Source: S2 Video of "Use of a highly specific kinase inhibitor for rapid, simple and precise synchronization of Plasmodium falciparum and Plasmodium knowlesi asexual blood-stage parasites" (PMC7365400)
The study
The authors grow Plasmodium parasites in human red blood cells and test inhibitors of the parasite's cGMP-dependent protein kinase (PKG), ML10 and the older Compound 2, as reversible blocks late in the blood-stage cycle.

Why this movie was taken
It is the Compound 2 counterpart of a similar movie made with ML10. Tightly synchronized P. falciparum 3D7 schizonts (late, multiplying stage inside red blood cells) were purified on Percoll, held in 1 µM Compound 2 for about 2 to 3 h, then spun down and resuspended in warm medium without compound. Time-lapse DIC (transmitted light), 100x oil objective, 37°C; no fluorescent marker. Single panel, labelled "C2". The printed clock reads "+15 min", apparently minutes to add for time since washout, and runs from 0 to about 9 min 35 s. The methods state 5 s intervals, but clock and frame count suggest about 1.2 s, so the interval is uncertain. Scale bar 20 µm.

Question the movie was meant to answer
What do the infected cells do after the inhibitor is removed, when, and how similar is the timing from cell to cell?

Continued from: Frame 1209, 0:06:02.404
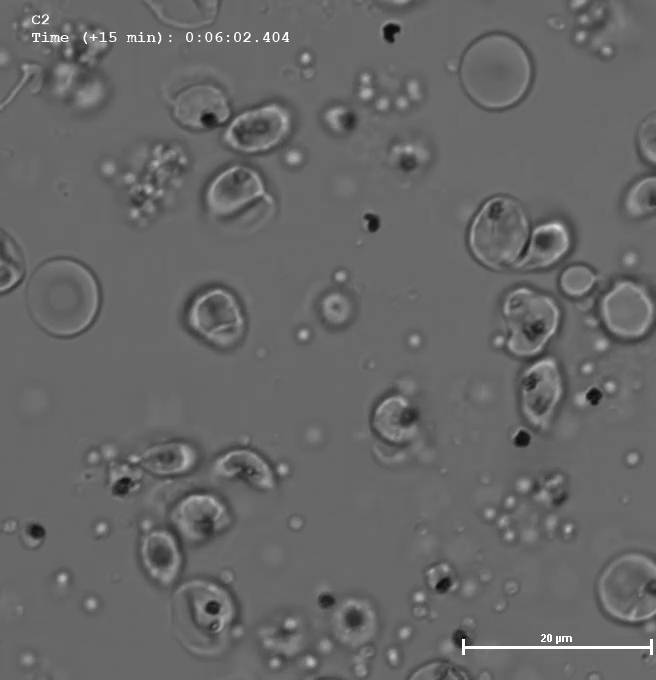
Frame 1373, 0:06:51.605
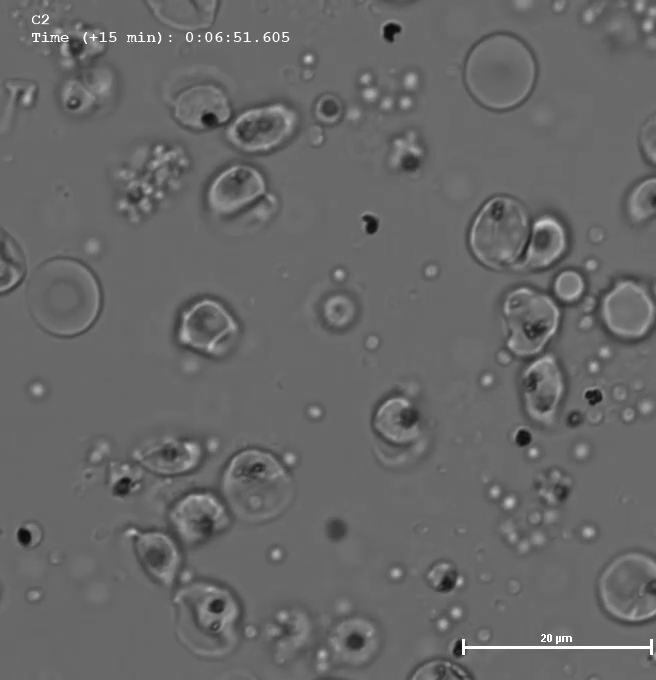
Egress stays paused: no cell in view opens between about 21.0 and 21.9 minutes after washout, so the clear total remains sixteen, and it is now about 1.5 minutes since the last burst. The remaining infected cells keep their outlines and pigment, which supports an early responsive wave followed by less mature, slower or damaged parasites.

The crescent-shaped infected cell on the lower left shows its host envelope over about 25 seconds, ending as a pale, rounded cell about 7 µm wide with its haemozoin against one side and no merozoite outlines. Its envelope has come and gone before, so a flattened, haemoglobin-poor host cell turning face-on is likelier than swelling before egress, though some rounding is possible.

The left-central cell becomes star-shaped within about 17 seconds, then less spiky, as it has before; it is probably a folded host cell seen from changing angles. The oval lower-left cell gains a small pointed tip that persists, perhaps a membrane tether or an adhering merozoite; I see no entry.

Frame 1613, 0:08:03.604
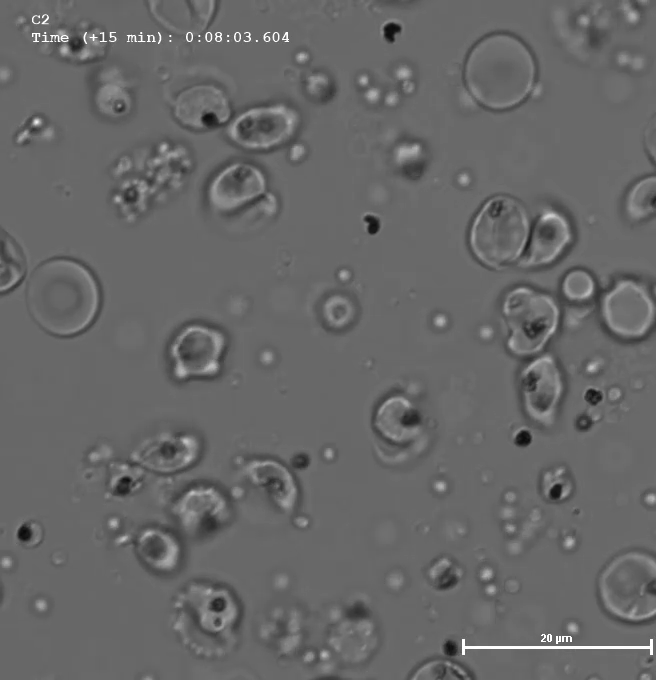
Egress remains stalled: no unambiguous burst occurs between about 21.9 and 23.1 minutes after washout, so the clear total stays at sixteen, more than two and a half minutes after the last one. Most remaining infected cells look unchanged, so the early wave has left a real lag or a non-responsive fraction.

The bottom-edge, dark-centred cell changes abruptly at about 22.9–23.0 minutes: within some two seconds its dark body moves about 2 µm from the centre to the edge, exposing a pale, granular disc. That could be a local opening with displaced pigment, but the cell's size and outline do not change and no merozoites scatter, so a sudden roll that swings the pigment to the side is likelier.

The lower-left enveloped cell gains a beaded outline by about 22.7 minutes and keeps it while its parasite stays compact. Its host membrane is probably crenating or vesiculating without productive egress. The neighbouring pale cell again becomes a crescent within 12 seconds; because its envelope has reappeared before, rolling is likelier than rupture. The oval cell rounds up as its pointed tip separates, favouring an attached body or tether over entry.

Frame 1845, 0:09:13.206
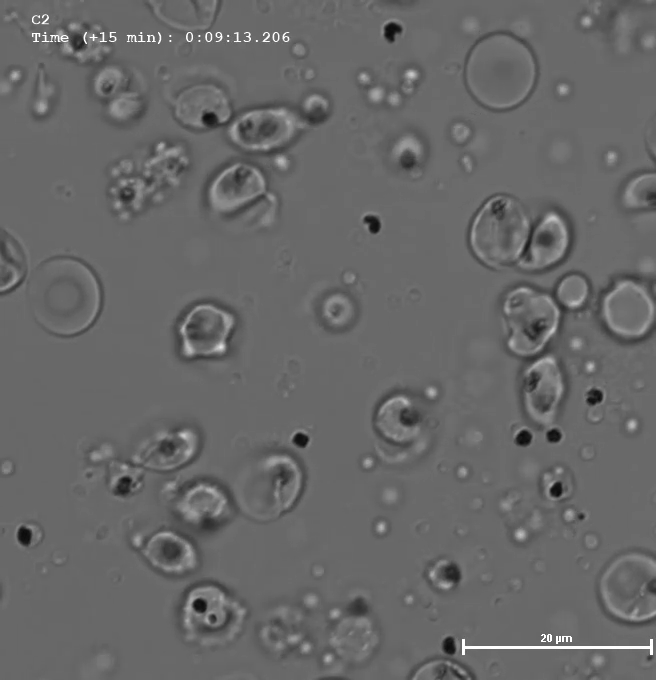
Egress stays stalled: I see no clear burst between about 23.1 and 24.2 minutes after washout, so the total holds at sixteen, nearly four minutes after the last one. Fourteen of these fell within about three minutes from 16.3 minutes, and the remaining cells are probably immature, slow or damaged; morphology cannot fully separate these.

The crescent-shaped cell turns back into a pale, rounded cell about 7 µm wide within 12 seconds, then tilts to show an internal line, probably a membrane fold. Its haemozoin stays against one side and its envelope persists, again favouring a flattened host cell rolling. The beaded cell has a smoother outline in places, so part of that beading was probably orientation rather than progressive vesiculation. The granular disc near the bottom edge keeps its size and still sheds no merozoites, weakening the case for opening.

At upper left, a small cluster unfolds into a knobbed thread and bends, probably host membrane remnant. The left-hand merozoite cluster still adheres after more than seven minutes, and I see no invasion.

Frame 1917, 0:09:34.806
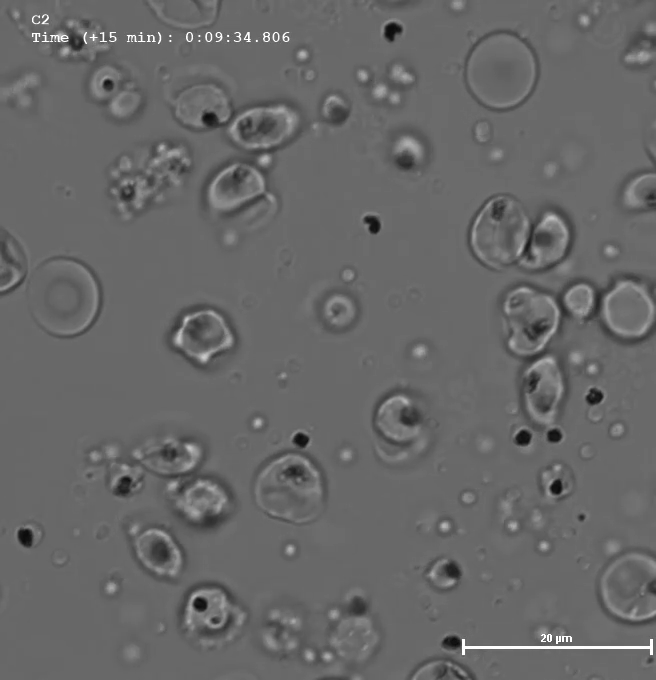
Egress remains stalled to the end of the movie: no infected cell clearly opens between about 24.2 and 24.6 minutes after washout, so the total stays at sixteen, more than four minutes after the last burst. Fourteen of these came within about three minutes, consistent with release from a shared PKG block. Without an uninhibited control, the movie alone cannot prove that.

The pale lower-left cell turns face-on over about 11 seconds and then holds a rounded, roughly 7 µm outline, again favouring rolling over swelling. Its haemozoin appears as several loose grains against one side, with no merozoite outlines around it. It is probably less mature or abnormal, which would explain why restored PKG activity did not make it egress. The other cells still closed are also mostly smooth: every clearly scalloped schizont seen at the start has now opened.

The star-shaped cell only rotates, the left-hand merozoites still adhere around their pigment, and I see no invasion.

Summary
Each mature schizont holds its merozoites behind two barriers, the vacuole membrane and the red-cell membrane with its cytoskeleton. From other work, PKG triggers calcium release and SUB1 discharge, which lead to the opening of both. Compound 2 stops parasites before this point.

No cell opened from 15 to about 16.3 minutes after washout. Then 16 schizonts egressed: fourteen between 16.3 and 19.4 minutes, and two at about 20.1 and 20.4. Two of the sixteen were only partly in view. Where the steps were visible, a lumpy mass became a grape-like bunch of distinct merozoites, often losing its rim. Other work links this change in DIC to vacuole rupture and host-membrane permeabilisation [PMC5500368], though DIC resolved neither membrane here. The bunch held for seconds to over 30 seconds, longer in some enveloped cells, then usually scattered within 2–8 seconds, leaving a haemozoin-bearing residual body. No clear burst followed up to 24.6 minutes. The remaining infected cells are mostly smooth and probably immature, abnormal or damaged; much of their shape change was rolling. I saw no invasion.

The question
The movie answers this partly. It clearly shows that cells can egress after Compound 2 removal, and when (1:20 to 5:25 on the clock, plus 15 minutes). Individual rupture takes seconds, while most responders are spread over about three minutes. The first frame shows no dispersed merozoites, so little egress probably preceded it here; 6:02 to 9:34 show the plateau.

Timing is therefore similar among responders, but about half of the infected cells never opened. The paired ML10 movie, viewed at intervals, also spreads its bursts over several minutes and leaves many smooth cells closed, so neither feature is peculiar to Compound 2. In another study egress began about 7.5–9 minutes after Compound 2 removal [PMC5500368]; why this field started later is not shown. Without an uninhibited control, the movie cannot prove a shared PKG block; one field and an uncertain frame interval limit precision.

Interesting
1. Starting shape predicts response. All sixteen cells that burst began scalloped, and I found no clearly scalloped cell still closed at the end; the roughly seventeen holdouts were smoother, including the pale cell with loose pigment grains. Scalloping probably marks completed merozoite formation, so the incomplete response may reflect maturity rather than failed washout. Fairly sure, but shape was judged knowing the outcome; score it blind before washout and stain merozoite membranes.

2. Final opening can lag. Two grape-like cells waited about 30 seconds while others opened in about ten, so host-cytoskeleton breakdown may vary independently of vacuole rupture. Moderately sure about the delay, less about its cause; label both membranes and perturb SERA6.

3. Parasites may not share an egress signal within one host cell. At 2:26 one lobe of the central cell burst; the other, with its own pigment, stayed as a pale ring about 4 µm across, releasing nothing to the end, although the shared host had probably opened. The left-hand cell began with two pigment spots and released a cluster that still adhered at the end; it too may have been doubly infected. Low confidence; image DNA, vacuole membranes and calcium in doubly infected cells, and test whether host-membrane remnants hold the cluster.

